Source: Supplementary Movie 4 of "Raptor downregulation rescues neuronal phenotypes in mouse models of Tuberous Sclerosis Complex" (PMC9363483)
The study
Tuberous Sclerosis Complex is caused by mutations in TSC1 or TSC2, whose products restrain mTORC1. The authors alter Tsc1 and mTOR complex components genetically in mouse neurons and examine signalling, cell size and activity.

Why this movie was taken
It is the control for a comparison with cultures lacking one copy of Tsc1. It shows a primary hippocampal culture from a newborn Tsc1 wt/wt;Rptor wt/wt;Emx1-Cre+ mouse (Cre present, no floxed alleles). AAV-jRGECO1a, a calcium indicator driven by a neuronal promoter (brighter when calcium rises), was added on day 2 in vitro; spontaneous activity was imaged on day 14. Single grayscale panel, widefield, 10x objective, recorded at 8.91 Hz. The legend gives a 32 s movie at 20 frames per second; the file has 650 frames. No clock is printed. Scale bar 250 µm.

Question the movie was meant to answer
What spontaneous calcium activity do these neurons show, in single cells and across the field?

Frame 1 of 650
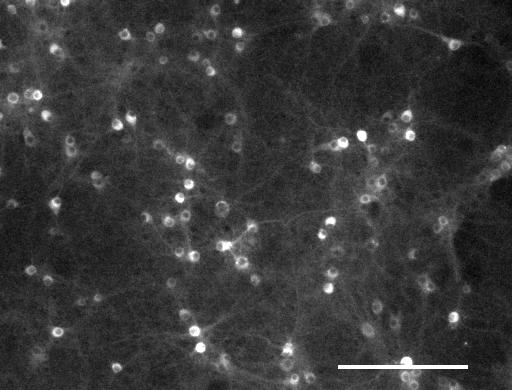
Hippocampal neurons dissociated from a newborn mouse have rewired themselves in the dish. By day 14 such cultures normally contain mostly excitatory glutamatergic neurons and a minority of GABAergic interneurons, joined by working synapses. When one neuron fires, voltage-gated channels and NMDA receptors let calcium in. jRGECO1a brightens within tens of milliseconds and decays over several hundred, so single spikes blur together and bursts stand out. Recurrent excitation can recruit the whole network into a burst, which then ends through synaptic depression, inhibition and afterhyperpolarization. With both Tsc1 copies intact and no floxed allele for Cre to cut, mTORC1 restraint should be normal, so this culture gives the baseline activity against which Tsc1 loss is judged.

At this moment the network is probably not in a full burst: the mesh of neurites is visible but dim, and most somata show a ring of cytoplasmic indicator around a dark nucleus, as expected for a sensor kept out of the nucleus. One frame cannot tell true rest from a weak or fading activation. A scattered minority of somata are much brighter, some filled throughout. These may be firing, but they may equally express more sensor, carry high resting calcium or be unhealthy. Only changes within each cell over time will reveal activity.

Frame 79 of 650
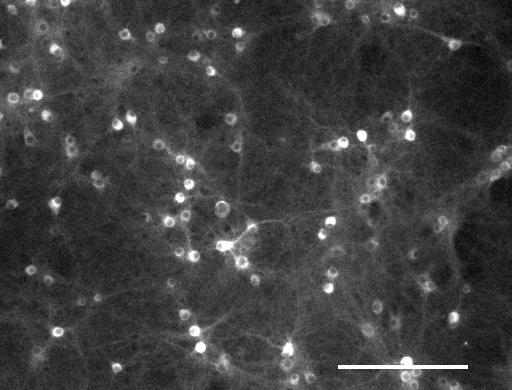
The network activates weakly once after a quiet stretch, fails to burst, and begins to rise again at the very end of this interval. Calcium in the neurite mesh is falling early on, so the opening frame caught a weak activation rather than full rest. After more than a second near baseline, the mesh brightens everywhere between frames 57 and 59 and peaks near frame 63, most strongly at the upper left. Many ring-shaped somata gain modestly with it. Such speed fits axonal spikes relayed through recurrent glutamatergic synapses; every region rises within the same recorded step, so its origin is unresolved. By frame 75 most of the gain has gone, probably because too few cells fired repeatedly to sustain it.

Between frames 77 and 79 neurites turn upward again across the whole culture, again most at the upper left. The central neuron and its process toward its neighbour brighten in the same step, so nothing shows that it leads.

These gains differ greatly between cells, which argues against a lamp fluctuation. Several of the brightest somata scarcely change, so heavy expression, high resting calcium or sensor saturation may set their brightness.

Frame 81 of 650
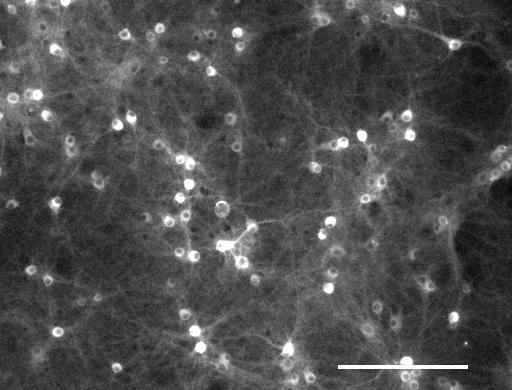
The network's new activation grows quickly into what looks like a burst, before calcium from the weak event has fully cleared. The rise that began one recorded step earlier roughly doubles between frames 79 and 81 (about 0.1 s, if each distinct image is one exposure), with neurites brightening from the upper left to the lower edge and right side, spanning roughly a millimetre. Diffusing calcium could not cover that distance so fast. Axonal spikes and rapid relay through excitatory synapses could, too quickly for this recording to show where it began. Residual calcium in terminals from the weak event may have raised transmitter release and helped this one grow, but that is a guess.

The neurite mesh gains more than most somata, probably because thin processes, with much membrane per volume, load quickly while the brightest cell bodies have little range left. Some moderate ring-shaped somata do rise, including one at the lower left with its process. Many others barely change.

The central neuron was already brighter just beforehand, but so was the mesh in every region, so it need not have triggered the burst.

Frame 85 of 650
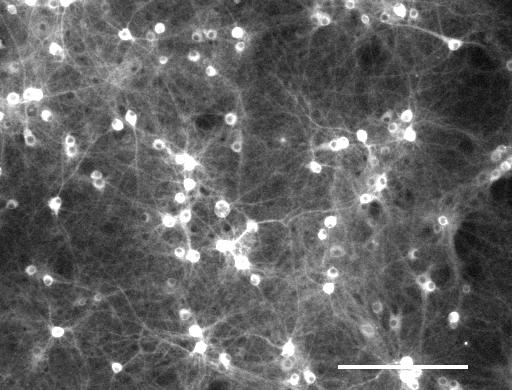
The burst now takes hold of the neurons themselves. After the initial rise in the neurite mesh, calcium builds modestly, then jumps between frames 83 and 84 in somata and their main dendrites across the culture, and stays high at frame 85. The mesh probably leads because axons and thin dendrites load with the first spikes and synaptic inputs, or because a few early cells have wide axonal arbors. Somata, with more volume per membrane, need repeated spikes, and their near-simultaneous jump fits recurrent excitation driving many cells into intense firing.

Dendrites now stand out from somata at the lower left, centre and upper left, suggesting that spikes and NMDA receptors load whole arbors. Some ringed somata fill in, probably from out-of-focus cytoplasm or display saturation. A few dim cells hardly change, so recruitment is incomplete.

The previous note caught only the onset: several bright somata it treated as unresponsive do participate.

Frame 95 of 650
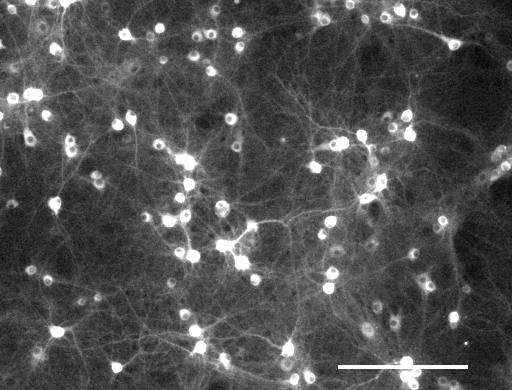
The burst is winding down in the neurites while calcium stays high in many cell bodies. The fine mesh stays bright at first, then fades through the second half of the interval, most clearly at the upper left and around the central cluster. Thin processes probably clear first because pumps and exchangers in their large membrane area serve little cytoplasm; somata hold more calcium per membrane, though saturation hides early decline in the brightest. At the lower right, the crowded somata separate as their glare falls, so some cell bodies are already recovering. Synaptic depression and afterhyperpolarization probably end the drive, but calcium alone cannot identify the brake.

Some neurons run against this decline. A dim soma left of the central cluster brightens steadily into a crescent, and a neuron right of centre fills along with a nearby process. They may be recruited late, keep firing, or release stored calcium. Recruitment was therefore still spreading when the previous note called it incomplete.

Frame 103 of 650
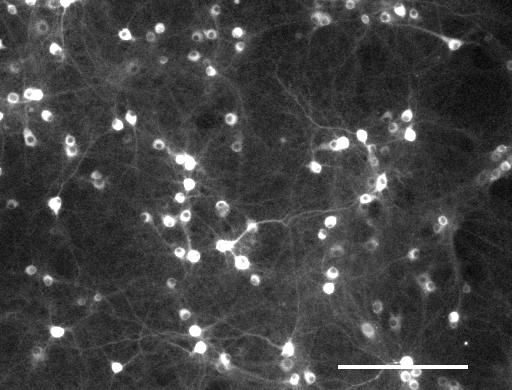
The network's burst has stopped spreading and the culture is returning toward rest. Over about half a second (if each distinct image is one exposure), the fine neurite mesh fades steadily across the whole culture, with no rebound and no clear new recruitment. That fits firing having largely ceased while pumps and exchangers clear calcium. jRGECO1a itself releases calcium over several hundred milliseconds, so spiking probably ended earlier than the fading suggests.

Recovery now reaches the cell bodies. In the paired neurons of the right-hand cluster the dark nucleus reappears inside a thinner bright ring, and the large soma above the central cluster dims as well. Thick dendrites lag behind the mesh: the central neuron's process and the branched dendrite farther up remain distinct, probably because they have more cytoplasm to clear per unit of membrane. Many of the brightest somata still look saturated, so this display cannot tell whether they are recovering too.

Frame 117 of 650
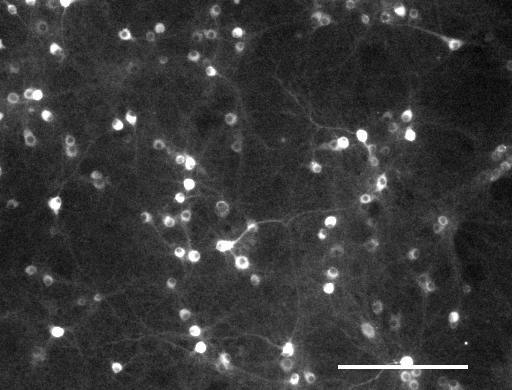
The network stays silent and keeps clearing calcium, with no new burst over roughly 0.8 s (if each distinct image is one exposure). The network is probably still held down by depleted transmitter release and afterhyperpolarization, though a simple lack of triggering spikes would look the same.

Recovery now reaches many of the cell bodies that the last note could not judge. Dark nuclei reappear in the touching pair at the upper left, in several members of the chain left of centre and in the large soma just below the central neuron. Their earlier solid appearance therefore came partly from burst calcium, not only from heavy expression.

Larger dendrites are emptying too: the long diagonal dendrite of the left-hand neuron fades almost into background, and the branched one above centre thins. The central neuron and its thick process remain bright, as do a few filled somata. Slow clearance, strong expression or continued firing could each explain that persistence.

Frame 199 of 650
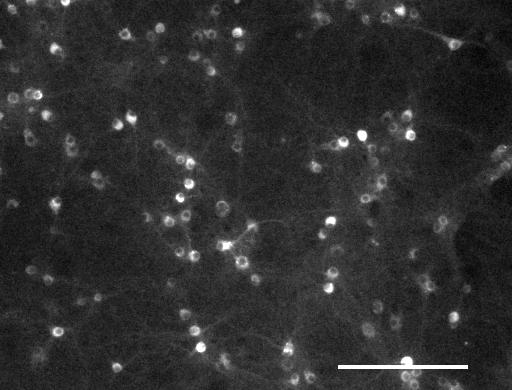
The culture settles into an interburst rest lasting about 4.6 s (if each distinct image is one exposure), with no network burst evident. Calcium falls fastest in the first 1.5 s or so, then levels off. That tail outlasts the sensor's own decay, so it probably reflects slow final extrusion, perhaps with mitochondria releasing calcium they took up during the burst.

Resting brightness now separates from burst calcium. A small soma below the left-hand chain drops almost to background, so most of its earlier signal was activity. The left-hand neuron regains its dark nucleus. The branched dendrite above centre disappears while the soma it meets stays solid, suggesting heavy expression or high resting calcium there. Such unequal loss argues against bleaching as the main cause.

The central neuron, left open last time, also declines without a clear rebound: its process dims and a dark nucleus begins to show. Slow clearance now fits better than continued intense firing, though sparse single spikes could go undetected.

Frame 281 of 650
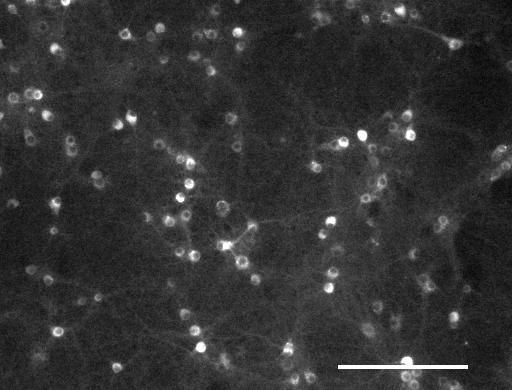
The network has no full burst over about another 4.6 s (if each distinct image is one exposure), but two kinds of smaller activity appear within the rest.

First, a scattered handful of neurons fire together. Around frame 213 the crescent-shaped soma right of centre and its long process brighten with the small soma below the left-hand neuron, the crescent-shaped soma left of the chain, a lower-left soma and a few others out to the right edge, up to about 0.7 mm apart. Their rises begin within a few recorded steps and mostly fade by about frame 245, while most other cells hardly change. Such timing suggests shared synaptic input or direct coupling among them, probably with brief spike trains in each. They could be interneurons, but nothing here identifies them. The small soma scarcely responded to the last burst, so it follows this group more closely than the whole network.

Then, near frame 257, calcium rises briefly across the neurite mesh, only about a twentieth as much as in the last burst, with modest gains in the central pair and its rightward neurite. The small soma flares again around frame 277 and the mesh stays slightly raised, so excitability may be returning.

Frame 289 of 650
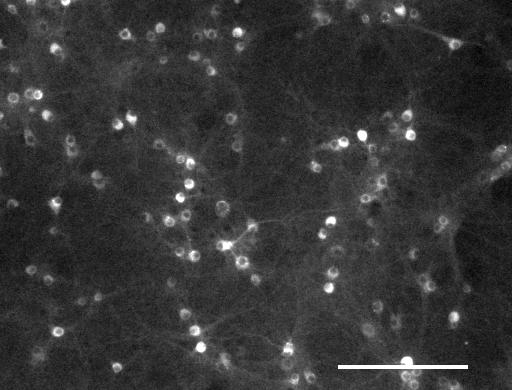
Thin processes in several parts of the culture gain calcium while most cell bodies stay at rest, so the network is probably becoming more active without yet bursting. The change comes mainly after frame 284, within a few tenths of a second if each distinct image is one exposure. The neurite running rightward from the central pair becomes clearer along much of its length, and a process stands out from the lower-left pair toward the centre, with a faint rise in the mesh around the left-hand chain. Sparse spikes or synaptic input could load these narrow processes while barely changing the larger somata. This resembles the neurite-led onset of the earlier burst, but much weaker; it could be a prelude or a local event that dies out.

The small soma below the left-hand neuron dims again, ending its second brief flare just as the mesh begins to rise. Its firing therefore does not simply follow the activity of the wider network.

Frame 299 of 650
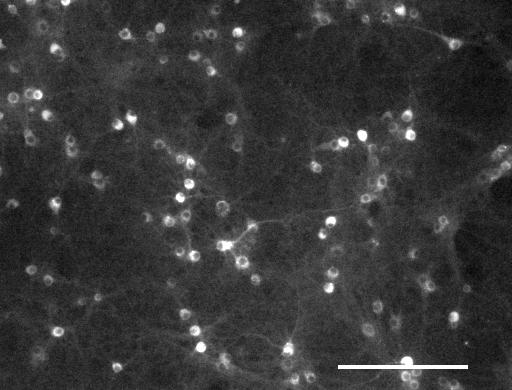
The network's weak activation spreads and then dies out without becoming a burst, which settles the question left open last time. The neurite mesh jumps between frames 289 and 291 in every part of the culture, creeps up to a peak near frame 295 and fades by frame 299, so the event was broad and held for about 0.4 s (if each distinct image is one exposure). Its mesh gain is about a fifth of the last burst's. Roughly half of the unsaturated somata also gain a little calcium, though most keep dark nuclei. The event is thus a small version of a burst rather than activity confined to neurites: probably many neurons fired a few spikes, too few to drive one another into repeated firing. Incomplete synaptic recovery or inhibition could have stopped it; the movie cannot distinguish these.

Individual processes follow different courses. The lower-left pair's process fades, whereas the lower-centre neuron's upward process becomes clearer and stays visible. The neurite from the central pair can now be followed almost to a ringed soma on the right, though this does not show a synapse there. Local spiking or slower clearance could explain such persistence.

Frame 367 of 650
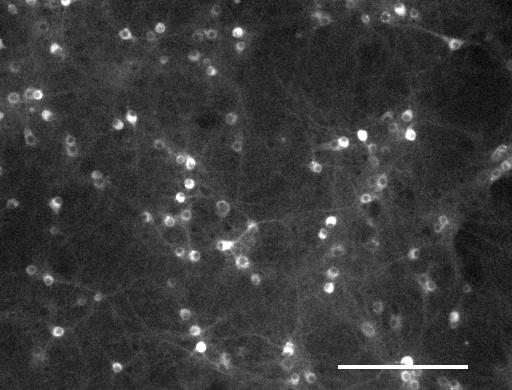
The network rests for most of this interval, then a few neurons brighten just ahead of a new mesh-wide rise. For about 3 s (if each distinct image is one exposure), the mesh left by the weak event stays low. The central pair's neurite and the lower-centre neuron's upward process lose contrast overall, so their persistence probably reflected lingering calcium.

By frames 361-365, while the mesh has hardly moved, calcium climbs in the crescent-shaped soma beside the left-hand chain, the small soma below the left-hand neuron and the lower-left pair's right-hand soma with its process toward the centre; the crescent right of centre follows. These cells flared together once before, around frame 213, so the group is probably firing together again. Here it precedes wider activity by a few tenths of a second, which could mean that it helps excite the network, shares an early input with it, or merely coincides.

By frame 367 fine neurites are clearer across the culture, including those fanning above the bright lower-right soma. Most somata keep dark nuclei, so widespread repeated firing has not begun. This wave could grow or fail like the last.

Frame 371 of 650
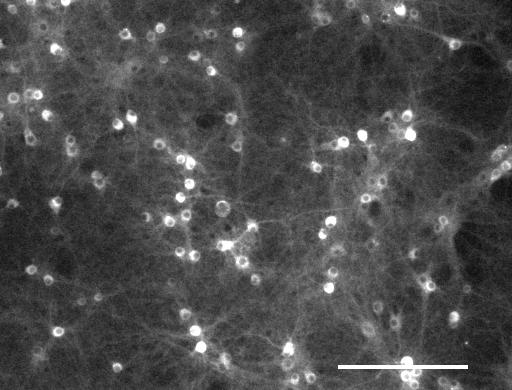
The activation carries on growing into a culture-wide event, and cell bodies are joining, so it has not failed at the stage left open last time. The mesh rises clearly in both recorded steps, about 0.2 s in all if each distinct image is one exposure. Neurites sharpen around the left-hand chain, near the upper left, and along the right-hand cluster's arching process. Such wide, fast recruitment fits axonal spikes relayed through excitatory synapses.

Somata join almost in step with the mesh, but selectively. Rings brighten at the top of the left-hand chain and in the large soma above the central pair, while one lower-centre soma and part of the lower-right group fill in. Most others keep dark nuclei, probably having fired few spikes so far.

Most of the cells that brightened early do not follow this rise. The crescent left of the chain falls back as its surroundings brighten, the lower-left pair's right-hand soma peaks and then dims, and the small soma below the left-hand neuron is near rest; the crescent right of centre only holds its level. Inhibition or afterhyperpolarization may be quieting them, so early activity does not mark them as drivers.

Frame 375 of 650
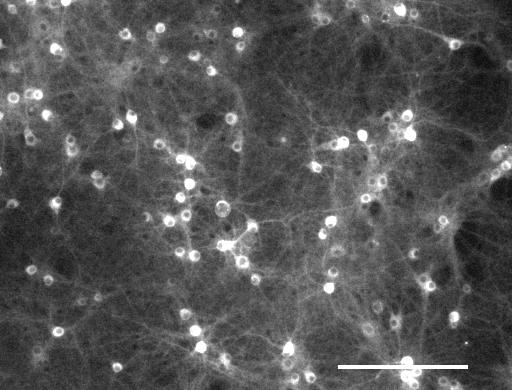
The network passes from its early rise into a full-burst pattern, with main dendrites and somata now loading across the culture. In about 0.2 s (if each distinct image is one exposure), calcium first rises mildly in the mesh. By frame 375, individual arbors stand out: the left-hand neuron's long diagonal dendrite, the branched dendrite above centre and a process descending from an upper-left soma. The first two also filled in the last burst and emptied afterward, so the same neurons are recruited again, roughly 16 s after that burst. Their return suggests that synapses have recovered enough for recurrent excitation to drive repeated spiking and open NMDA receptors, which the failed event did not achieve.

Somata gain too, in the left-hand chain, where one ring fills in, and in the right-hand cluster. Many others keep dark nuclei, so somatic loading is still weaker than at the last burst's jump; whether it will catch up is not yet clear.

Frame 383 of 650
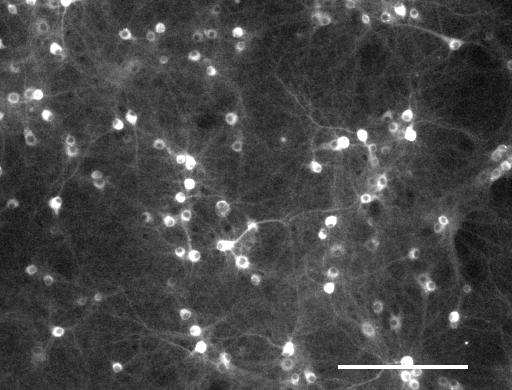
The burst is already ebbing in the mesh, while a subset of neurons keeps gaining calcium. Over about 0.4 s (if each distinct image is one exposure), fine neurites hold near their peak for one recorded step, then fade across the culture, probably because widespread axonal firing is stopping and thin processes clear quickly.

Individual arbors run the other way. The central neuron's process and its rightward neurite brighten, as do the branched dendrite above centre and the left-hand neuron's soma and diagonal dendrite. These gains look greater than the lower background alone would explain, and fit repeated spiking or NMDA-receptor entry in larger dendrites, with the sensor's slow response adding some lag.

Somatic loading catches up only in part: one of the touching upper-left pair, the lowest soma of the left-hand chain and an isolated lower-left soma fill in, whereas the large soma above the central pair and another chain member dim. Recruited neurons therefore differ in how long they fire, or how fast they clear calcium.

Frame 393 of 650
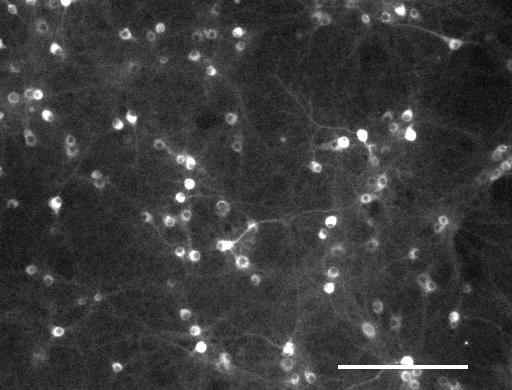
The network's second burst ends without ever loading the cell bodies as fully as the first. Over about half a second (if each distinct image is one exposure), the neurite mesh fades steadily across the culture, including the right-hand cluster's arching process, so synchronized firing has probably stopped while pumps and exchangers clear calcium. The left-hand neuron's diagonal dendrite now empties as well, and its isolated lower-left counterpart and several ringed somata dim. Late gains in these cells were therefore brief. The central neuron's process and the branched dendrite above centre again clear more slowly, as after the first burst.

One neuron runs against the decline: the crescent-shaped soma left of the chain brightens, and a thin process appears running from it toward the chain's lowest cells. It had also brightened before this burst and sagged while the mesh was brightest, so it is probably resuming firing rather than being recruited late. Release from inhibition as the burst ends would fit, but so would an input of its own. In the first burst it was slow to fill, so its activity need not peak with the network's.

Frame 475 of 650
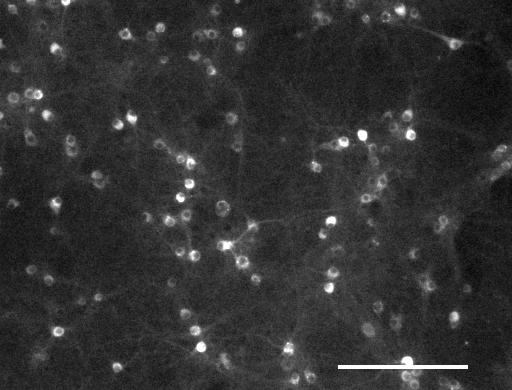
The network falls back toward rest and clears its second burst, with no new full burst over about 4.6 s (if each distinct image is one exposure). Calcium follows the same course as after the first burst: the mesh and larger dendrites lose most of their signal in roughly the first 1.5 s, then change slowly. Similar recovery kinetics probably reflect the same pumps and exchangers.

The branched dendrite above centre largely empties by about frame 420, while the soma it meets stays solid, as it did before. That repetition strengthens the case for heavy expression or high resting calcium there. Nearby bright somata and the left-hand neuron instead regain dark nuclei, so part of their filling came from burst calcium. The central neuron's process and rightward neurite fade last.

Near frame 457, about 4.5 s after the burst's peak, a small, brief rise crosses the mesh and a minority of somata. The crescent left of the chain, which had dimmed, brightens most clearly with it, and the small soma below the left-hand neuron flares weakly soon after. The network can therefore already be weakly excited, although synaptic depression or afterhyperpolarization may keep the response small.

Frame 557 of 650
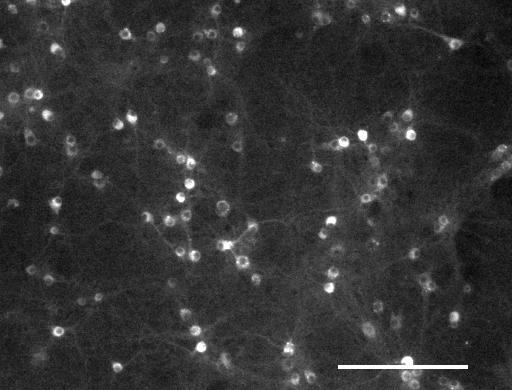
The network rests for most of another 4.6 s (if each distinct image is one exposure), but neurons fire within that rest, some alone and some together. The small soma below the left-hand neuron brightens around frames 525-530 together with the lower-left pair's right-hand soma and, weakly, the crescent right of centre; all have fallen by frame 543. Rises that clear in under a second fit brief spike trains better than sustained calcium release. Soon after, one bright soma high in the left-hand chain jumps near frame 533 and fades slowly with no matching network event, as expected for a single cell firing on its own.

Between frames 543 and 557 the crescent left of the chain brightens, with its process toward the chain's lowest cells, and by frame 557 the small soma and the crescent right of centre are rising too. These are members of the group that flared together around frame 213, so their joint activity recurs outside bursts and is less likely to be chance.

At frame 557, fine neurites also become slightly clearer beside the small soma, near the lower-right soma and at the right edge, while most somata keep dark nuclei. This is about 10 s after the second burst's peak, and could grow or fail.

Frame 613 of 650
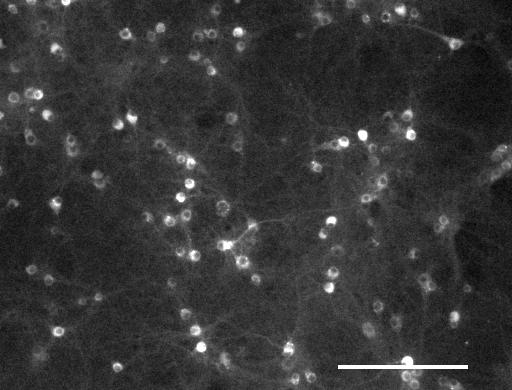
The network activates weakly but again stops short of a full burst. First the scattered group continues to fire together: through about frame 575 the small soma below the left-hand neuron, both crescent-shaped somata and several distant cells stay bright while most others do not. These largely match the cells that flared around frame 213, so they behave as a recurring group with shared input or mutual connections. The small soma's flare lasts about a second and the left-hand crescent's more than two, too long for a single spike.

The wider network responds separately. A slight mesh rise near frame 577 is followed by a stronger one that peaks around frame 585 across the culture, at about a tenth of the first burst's mesh gain, then fades by about frame 604. The small soma is already falling by then, so the group and the network are not simply in step. Most somata keep dark nuclei, so few neurons probably fired repeatedly; inhibition or too few synchronous spikes could have held it back.

By frame 613 both crescents and the small soma have dimmed, while the central pair's rightward neurite and the lower-centre neuron's upward process are clearer and the mesh is rising slightly, perhaps the start of another activation.

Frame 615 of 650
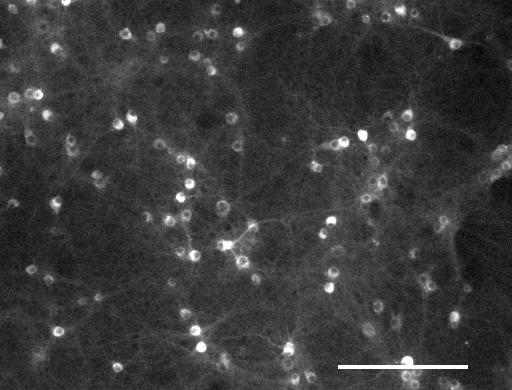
The network activates again, with calcium rising in thin processes across most of the culture within a single recorded step (about 0.1 s if each distinct image is one exposure). The possible start seen at frame 613 has therefore become widespread. The mesh brightens from the upper left to the lower edge and the right-hand cluster, where the arching process stands out, while neurite-poor patches beside it stay dark, so a brighter lamp is unlikely. Spikes spreading along axons and through excitatory synapses probably explain this speed.

Specific processes load too: the lower-left pair's process toward the centre, one linking cells in the left-hand chain, and one from the central neuron to the large soma below it. Most somata keep dark nuclei, so few have probably fired repeatedly yet. Mesh-wide onsets like this preceded both bursts and the failed events. This one comes roughly 13 s after the second burst, so synapses may have largely recovered, but the outcome remains open.

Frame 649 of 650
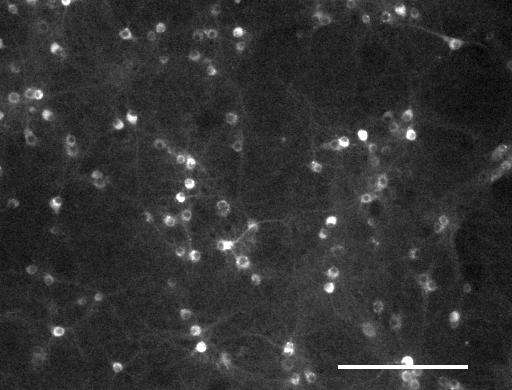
The network's latest activation grows a little further and then dies away without becoming a full burst, which settles the outcome left open last time. The neurite mesh peaks near frame 619, about 0.2 s into this interval (if each distinct image is one exposure), at under a fifth of the first burst's mesh gain. It then fades across the culture, mostly in the first second or so, and no rebound follows. Some somata gain slightly with it, but most keep dark nuclei, so repeated firing probably never spread widely. Since about 13 s of rest had passed, incomplete synaptic recovery becomes a less convincing sole explanation; inhibition or too few synchronous spikes could equally have stopped it.

A few neurons had shared the load: the upper soma of the lower-left pair dims and the left-hand neuron's nucleus becomes clearer. The link from the central neuron to the large soma below it fades, while its thicker process persists, again consistent with slower clearance. The group that flared around frame 213 stays mostly quiet.

Across this recording, then, the control network alternates rare, culture-wide bursts with weaker activations of graded size, repeated joint firing by a small group, and single-cell events. Two full bursts are too few to define a rhythm; irregular bursting is reported for hippocampal cultures of this age (PMC10245748).

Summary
These hippocampal neurons form a recurrent network in which spikes and probably NMDA receptors load calcium, while pumps and exchangers clear it. Times assume each distinct image is one exposure, so the file spans about 36 s. The recording opens on a fading weak activation. A larger weak one peaked at about 3.5 s and mostly subsided. From 4.3 s a full burst grew: the neurite mesh peaked at 4.8 s and somata a few tenths of a second later, and the cells cleared over the next few seconds. At 12-13 s a scattered handful of neurons flared together. A weak activation peaked at 16.5 s without recruiting most somata strongly. Another rise began by 20-21 s, after several of the scattered group had brightened, and became a second, smaller burst peaking at 21.1 s. The group flared again at about 31-32 s, and weak activations peaked at about 33 s and 34.7 s; both faded. Excitatory relay probably explains the fast spread; synaptic depression, afterhyperpolarization or inhibition may end it, but calcium alone cannot show which.

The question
The movie answers it partly. These control neurons show two culture-wide bursts (frames 77-103 and 367-393), four clear weaker activations (peaks near frames 63, 295, 585 and 619), smaller mesh-wide ones (near 257 and 457), joint firing by a few scattered cells (near 213-230 and 555-575) and single-cell events (a chain soma near 533). Participation is uneven: at frame 103 many somata and long dendrites are filled, at frame 393 fewer, and at frames 299 and 649 most somata keep dark nuclei. Spike counts, silent cells and burst origins remain unresolved, because bright somata saturate and the sensor is slow. Two bursts in one culture cannot set a rate: the paper's other control culture (Supplementary Movie 1) shows one large culture-wide rise in a file of the same length. Nothing here measures the effect of Tsc1 loss.

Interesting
First, activations are graded. The weak ones reach about a tenth to a third of the first burst's mesh gain, and in the larger of them about half of the unsaturated somata also gain a little. They look more like small bursts that fail to grow than activity confined to neurites. I am fairly sure of the sizes, less of the cause. Blocking GABA-A receptors to see whether failed events become bursts, or voltage imaging, would test it.

Second, a small set of neurons spread over most of the field, including the small soma below the left-hand neuron and both crescent-shaped somata, flares together near frames 213 and 560, yet gains little or nothing in most weak network activations. Several of its members also brightened just before the second burst, but not before the first. They may be interneurons, or cells sharing an input or electrical coupling. I am fairly sure of the joint timing and unsure of identity; interneuron staining afterward, and blocking glutamate receptors, GABA receptors or gap junctions, would separate these.

Third, the branched dendrite above centre and the left-hand neuron's diagonal dendrite fill in both bursts. Some neurons may be preferred participants because of strong inputs or high excitability. Confidence is low with two bursts; longer recordings with patch clamp would test it.

